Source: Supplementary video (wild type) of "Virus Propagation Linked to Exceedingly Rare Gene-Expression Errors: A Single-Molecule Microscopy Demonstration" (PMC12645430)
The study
Phage T7 needs a protein of its E. coli host, thioredoxin, as a processivity factor for the viral DNA polymerase. The authors alter the thioredoxin gene carried on a plasmid in E. coli lacking its own thioredoxin genes, and use fluorescent tags to count thioredoxin molecules per cell.

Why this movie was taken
It illustrates the single-molecule localization experiment. "Wild type" most likely means knockout cells carrying the intact thioredoxin gene (no inserted stop codon) fused to mEos2, a green fluorescent protein that 405 nm light converts to a form imaged with 561 nm excitation. Cells are chemically fixed on glass; the methods describe no phage in these imaging samples. The single panel presumably shows the converted form (red). TIRF illumination reaches about 150 nm deep, with 405 and 561 nm light on continuously. Exposure 100 ms; pixel about 102 nm, so the field is about 26 µm wide. No clock or scale bar is visible, and playback speed is not stated. Gold beads may have been added for drift correction.

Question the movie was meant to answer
What fluorescence is detected in each cell during continuous illumination, and how does it vary between cells and over time?

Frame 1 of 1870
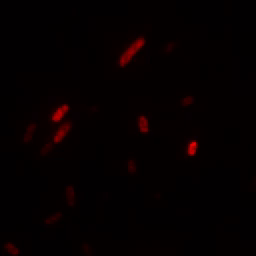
These are fixed E. coli, probably knockout cells whose only thioredoxin comes from a plasmid, fused to mEos2. In living cells thioredoxin is a small, soluble cytoplasmic protein that passes electrons to reduce disulfides in enzymes such as ribonucleotide reductase. T7 borrows it: its DNA polymerase binds thioredoxin and then stays on the template for far longer. No phage appears to be present here, so the movie probes host supply. Fixation has ended synthesis and growth, leaving each cell with a fixed stock of fusion protein; 405 nm light should convert mEos2 molecules progressively while 561 nm light excites and bleaches the converted ones.

At the start, many cells already hold enough converted mEos2 that molecules overlap, filling whole rods about 1.5 to 4 µm long rather than appearing as separate spots. The signal spans the cell body, as expected for a cytoplasmic protein, and its mild graininess is not enough to claim clusters. Cells differ sharply: a short rod and a long, possibly predivisional one are bright, while others are barely detectable. Variable plasmid copy number or expression probably contributes, but uneven conversion or contact with the thin TIRF layer could too, so brightness is not yet a molecule count.

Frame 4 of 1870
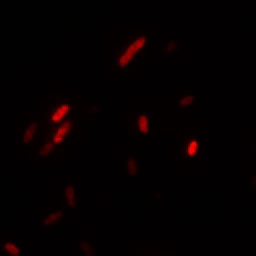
Conversion of mEos2 is probably outpacing bleaching: most thioredoxin-fusion cells are brighter than three frames ago, by roughly a fifth in the long rod and by well over half in the dim cell touching the lower of the two neighbouring rods and in the rod at the field's edge. If each movie frame is one 100 ms exposure, this took about 0.3 s, far too fast for new protein to be made and matured even in living cells. In these fixed cells, more of the existing stock has presumably been switched to the converted form by 405 nm light. A laser or camera start-up effect should have lifted everything together, but the faint haze around the cells falls and the compact spot beside the upper neighbour does not brighten.

The brightness ranking is largely unchanged, so the cells' differences are not momentary blinking. The earlier graininess has mostly smoothed out within the same outlines. Lasting thioredoxin clusters would have stayed put in fixed cells, so this favours protein spread through the cytoplasm, although video compression may contribute to the smoothing.

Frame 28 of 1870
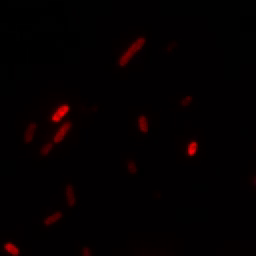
Conversion of mEos2 keeps the upper hand for only about another second, then bleaching takes over in the fastest cells. The short bright rod, the central short rod, the long rod and the lower neighbour are at their brightest about 0.8 to 1.2 s after the start, if each frame is one exposure, then lose roughly a quarter to two-fifths of that signal by the end of the interval. In fixed cells this most likely means that 561 nm light is destroying or darkening fluorophores faster than 405 nm light replaces them; it need not mean that thioredoxin itself is lost.

The timing differs between cells. The rod at the lower-left edge gains about half again and is still at its plateau, and the upper neighbour peaks later than the lower one and has lost little. Slower conversion together with slower bleaching is what weaker light toward the field's edge would produce, so the edge rod needs no special biology. The two neighbours nearly touch, so uneven light is a less complete explanation for them; a larger unconverted reserve or different contact with the TIRF layer could contribute. Signal still fills the rods, so many molecules overlap and single-molecule counting is not yet possible in the bright cells.

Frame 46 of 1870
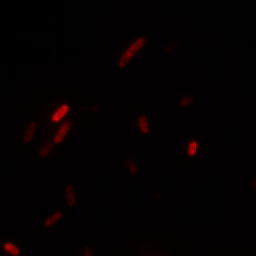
The converted mEos2 pool keeps shrinking, and the decline now reaches cells that had seemed to resist it. Over about 1.8 s, if each frame is one exposure, the upper neighbouring rod and the bright short rod lose roughly a fifth, much like the lower neighbour, the cell touching it and the long rod, and the rod at the lower-left edge begins to fall too. Only a few percent of the upper rod had reached the display limit, so clipping hid little of its earlier behaviour: its decline really began later. A shared, gradual fall fits 561 nm bleaching outpacing 405 nm conversion across the field, with each cell starting down at its own moment.

As the pool thins, the long rod looks more uneven, with a brighter point near its middle that was not distinct shortly before. In a fixed cell this is probably a few molecules newly converted or emerging from a dark state, rather than thioredoxin gathering there, though noise or compression could contribute. Most rods are still filled with overlapping signal, so their molecules cannot yet be counted individually.

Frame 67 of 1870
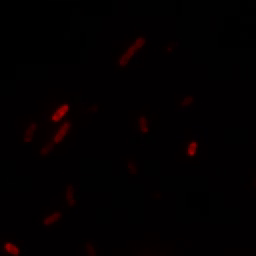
The converted mEos2 pool continues to drain by the same gradual bleaching, with no sign yet that conversion has caught up. Over about 2.1 s, if each frame is one exposure, the long rod, the two neighbouring rods and the central short rod all dim in small steps. The brightness order hardly changes within these two seconds, but it is no longer the order in which the movie began: the long rod, among the brightest at first, has fallen well below the upper neighbour and the lower-left rod, which started far dimmer. Each cell's pace of conversion and bleaching, and not only its starting converted stock, now sets how bright it looks, so a single frame would misrank the cells' thioredoxin.

The bright point in the long rod was gone within a few frames, which supports brief emission or noise over a lasting thioredoxin cluster. Dimmer cells are becoming patchier: the pale rod left of the neighbouring pair now shows uneven signal along its length, probably because fewer emitting molecules remain to average out. By contrast, the nearly dark cell beside the long rod keeps a faint spot in the same place. This could be a few long-lived or repeatedly blinking molecules, a small fixed cluster, or a bead, and its later behaviour may help separate these.

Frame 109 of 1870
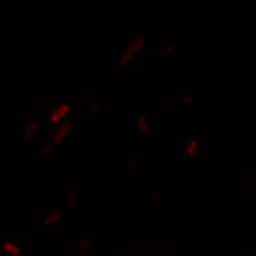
The fixed stock of converted mEos2 keeps draining while a compact source beside the cells begins to flicker. Over about 4.2 s, if each frame is one exposure, the long rod, both neighbouring rods and the bright short rod lose about a third to two-fifths of their signal. The rod at the lower-left edge loses about a quarter; it is far from the display limit, so its slower loss is real and fits weaker light, shallower TIRF contact or a larger unconverted reserve.

Beside the upper neighbour, in what seemed a nearly dark cell, a compact spot strengthens, weakens, strengthens again and fades in place, ending a little above its starting level. This fits blinking or successive conversion of one or a few mEos2 molecules, but a flickering bead could look the same. The spot beside the long rod stays almost constant while that rod fades, as expected of a bead and not of a bleaching pool of mEos2.

The faint cell near the bottom edge appears displaced by roughly half a micrometre while its neighbours stay put. It is probably loosely attached and drifting, since fixed cells cannot swim, but uneven emission could mimic this.

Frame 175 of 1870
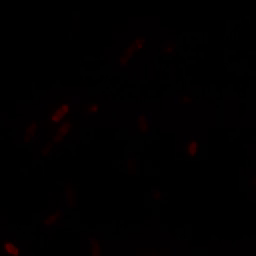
Bleaching still outpaces 405 nm conversion, leaving fewer lit mEos2 molecules in nearly every cell. Over about 6.6 s, if each frame is one exposure, the upper neighbour, the bright short rod and the long rod each lose over two-fifths of their signal, while the lower-left rod loses only about a quarter and so keeps its slower pace. As the pools thin, the brightest patches shift within the upper neighbour, and a point appears near one end of the long rod. In fixed cells this suggests different molecules lighting up, not thioredoxin moving to the poles.

The spot beside the upper neighbour strengthens again in place near the end and finishes brighter while the cells fade. Repeated blinking or fresh conversion fits, and converted mEos2 can switch off and on reversibly (PMC6260607), so each flash need not be a new thioredoxin molecule; a flickering bead is not excluded.

The faint bottom cell shifts back and forth by about a micrometre and now looks upright and elongated, strengthening the idea that it is loosely attached and wobbling or pivoting.

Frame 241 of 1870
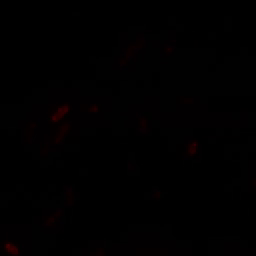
The converted mEos2 pool is thinning unevenly across the fixed cells, with bleaching still ahead of new conversion. Over about 6.6 s, if each frame is one exposure, the long rod falls to a faint outline, and the point at its end was gone within about a second. That fits brief emission rather than polar thioredoxin. The lower neighbour also fades considerably, while the upper neighbour and lower-left rod keep more signal. The upper neighbour's lower end is often its brightest part; a few long-lived or blinking molecules could explain this without lasting enrichment.

The spot beside the upper neighbour flares about 2 s into the interval, briefly outshining that rod, then drops back to a weak glow that stays level while every cell fades. The flare could be one or a few mEos2 molecules, but the steady glow beneath it does not behave like a bleaching pool. A bead with a molecule beside it, or a bead that itself flickers, fits at least as well; gold in nanometre gaps can show a stable baseline with intermittent blinking (PMC8139969).

The faint bottom cell wavers in position and nearly disappears, probably through drifting out of the field or the TIRF layer, although bleaching may contribute.

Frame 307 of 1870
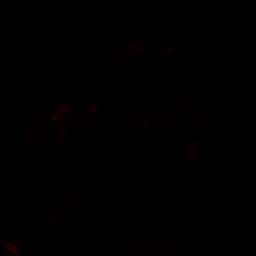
Bleaching is still draining the fixed cells, dim ones included, with no sign that 405 nm conversion has come into balance with it. Over about 6.6 s, if each frame is one exposure, the upper neighbour, the bright short rod, the lower neighbour and the already faint long rod each lose about a third of their remaining signal, and the lower-left rod about a quarter. The steps look smaller in the dim cells only because there is less left to lose.

The upper neighbour now breaks into patches, as expected when fewer lit molecules overlap. Its lower end stands out at the close, but was no brighter than the rest of the rod less than a second earlier, which favours changing emission over thioredoxin held at a pole.

The spot beside it stays in place without another large flare and ends at the level where it began, as does the spot beside the long rod. Such constancy under light that is bleaching every cell is what a bead would give; a small pool of mEos2 replenished exactly as fast as it bleaches is possible but less likely. The loose bottom cell is no longer detectable.

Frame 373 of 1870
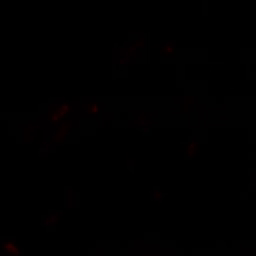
Bleaching still outruns 405 nm conversion in most of these fixed cells, but the loss of lit mEos2 has slowed to small steps. Over about 6.6 s, if each frame is one exposure, the upper neighbour, the bright short rod and the lower-left rod dim gradually. The central short rod and the long rod thin to broken, barely visible traces. The lower neighbour only flickers around a low level, and might be closer to a balance between conversion and bleaching.

In the upper neighbour, the bright lower end vanishes within about a second, returns about a second later, then yields to the upper end. Different molecules lighting up, or the same ones blinking, explain this better than thioredoxin held at one pole.

The compact spot beside the upper neighbour flares again in place in the last half second, clearly outshining that rod, and is already subsiding at the close; until then it had kept a constant level. No cell shows a comparable flash. The spot beside the long rod also holds its place and level. Steady sources that flare occasionally fit beads, alone or with an mEos2 molecule beside them, better than small cellular pools kept up by conversion.

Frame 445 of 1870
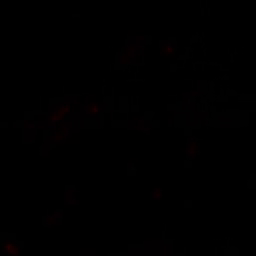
The remaining converted mEos2 is now so sparse that its turnover, as well as its overall loss, shapes what each cell shows. Over about 7.2 s, if each frame is one exposure, the upper neighbour and the lower-left rod each lose about a quarter of what was left, and the bright short rod remains as a weak patch. The lower neighbour shrinks to faint, changing fragments, so my idea that it was close to balance between conversion and bleaching looks doubtful. The long rod is still just detectable, perhaps sustained by slow conversion or simply by autofluorescence.

In the upper neighbour, the lower end brightens within about a second, then loses its lead, repeating the earlier switching and again arguing against a fixed polar store of thioredoxin. The spot beside it settles from its flare to its former level and stays there. The spot beside the long rod strengthens briefly about halfway through and returns to exactly the level it had before, so the brief event rides on a steady source. That is compatible with a bead plus a passing flicker, or with an mEos2 molecule close to it, and does not by itself report thioredoxin in a cell.

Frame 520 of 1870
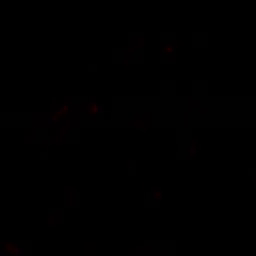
The brightest events now come from two compact sources beside the cells, not from the fading pools inside them. If each frame is one exposure, the spot beside the long rod flares about fourfold within the first half second, outshining every cell, and subsides within about a second; it flares again, less strongly, roughly 5 s in. The spot beside the upper neighbour brightens modestly about 1.5 s in and again near 5 s. The flares do not coincide with any rise in the cells, so fluctuating laser power is unlikely, and after each one the source returns close to its previous level. A blinking mEos2 molecule on or near a bead, or flicker of the bead itself, explains this better than a weak cellular pool. Cells holding many more mEos2 molecules show no flash of that size, which makes ordinary single-molecule emission a weaker explanation for the flares.

Elsewhere bleaching still wins: the lower neighbour and the long rod fall almost to background, the lower-left rod dims, and the upper neighbour thins while its brightest end changes again. The long rod's loss makes constant autofluorescence a poorer explanation for its lingering outline, although compression may erase the faintest signal. Darkness here marks spent or unconverted fluorophores, not absent thioredoxin.

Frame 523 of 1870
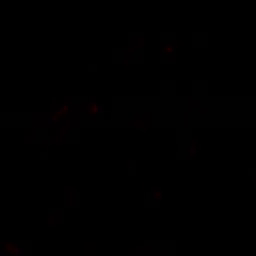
The fixed cells show no detectable change in lit mEos2 over these three frames, about 0.3 s if each is one exposure. The upper neighbour keeps its brighter upper end, and the spots beside it and beside the long rod hold their places and strengths, as does the lower-left rod. An equally short interval at the start brought a visible rise across most cells. Any net change from conversion or bleaching is now too small to see on this timescale, as expected once the early surge in converted protein has passed.

The match extends even to the faint grain, whereas a few emitting molecules and camera noise should vary between 100 ms exposures. Video compression has probably repeated nearly the same picture, so this stillness is not evidence that individual molecules stayed lit or that conversion exactly balances bleaching.

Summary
Thioredoxin, which T7 borrows to keep its DNA polymerase on the template, is followed here through an mEos2 fusion in fixed E. coli, with no phage apparently present. Because fixation stops synthesis, brightness tracks a fixed protein stock as 405 nm light converts it and 561 nm light excites and bleaches it. At 100 ms per frame (assumed), converted signal filled rods of very unequal brightness at the start and rose to a peak around frames 9 to 13 in most cells (about 1 s), with the lower-left rod holding a plateau to frame 29 (2.8 s). Bleaching then outpaced conversion everywhere: most cells had halved by frames 49 to 97 (5 to 10 s), the lower-left rod only by about frame 150 (15 s). By frame 373 (37 s) several rods were traces, and by frame 523 (52 s) a few weak rods remained. The lower-left rod was still a faint trace past frame 1200, and at the end only three compact sources were clear. Darkness probably means spent or unconverted fluorophores, not lost thioredoxin.

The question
Partly answered. Probable converted mEos2 fluorescence fills most rods in frame 1, varies from bright to barely detectable, rises 1.2- to 2.6-fold, then falls continuously. In the knockout and ochre movies the field instead starts as a bright haze that drops about three- to fourfold by frame 5 without an initial rise, which supports reading the wild-type rise as conversion. Those movies seem to be displayed on different scales, so brightness cannot be compared between strains. The frames give no thioredoxin count per cell: signals overlap early, and later no clear single flash was found inside a cell after frame 300, probably because the display scale and compression hide weak events. Brief flashes also appear in the knockout movie, so a flash alone does not identify thioredoxin–mEos2. Only every fourth frame was measured.

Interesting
1. Three compact sources (beside the long rod, beside the upper neighbour, and below centre) keep a roughly constant base level for all 1870 frames while the cells fade about a hundredfold or more, and the clear flares after frame 240 come from them. Long-lasting bright sources also appear in both other movies. They are most likely beads, with fairly high confidence; whether the flares are bead flicker (gold in nanometre gaps can blink, PMC8139969) or nearby mEos2 is unsure. A bead-only sample would tell.

2. Cells farther from the field's centre reach their peak later and fade more slowly: in 12 cells the time to half-brightness rises with distance (rank correlation about 0.8) and does not follow peak brightness. Weaker light toward the edge would explain both, so the lower-left rod need not hold more thioredoxin. The two neighbours still differ (about 81 against 61 frames to half), so TIRF contact or reserve may also matter. A flat-field calibration and unconverted green signal would separate these.

3. Bright ends in the upper neighbour switch repeatedly, without a lasting pole or cluster. This suggests dispersed thioredoxin, with moderate confidence. Drift-corrected localization maps, compared with free mEos2, would test it; a T7-infected sample with labelled polymerase could show whether infection redistributes thioredoxin.

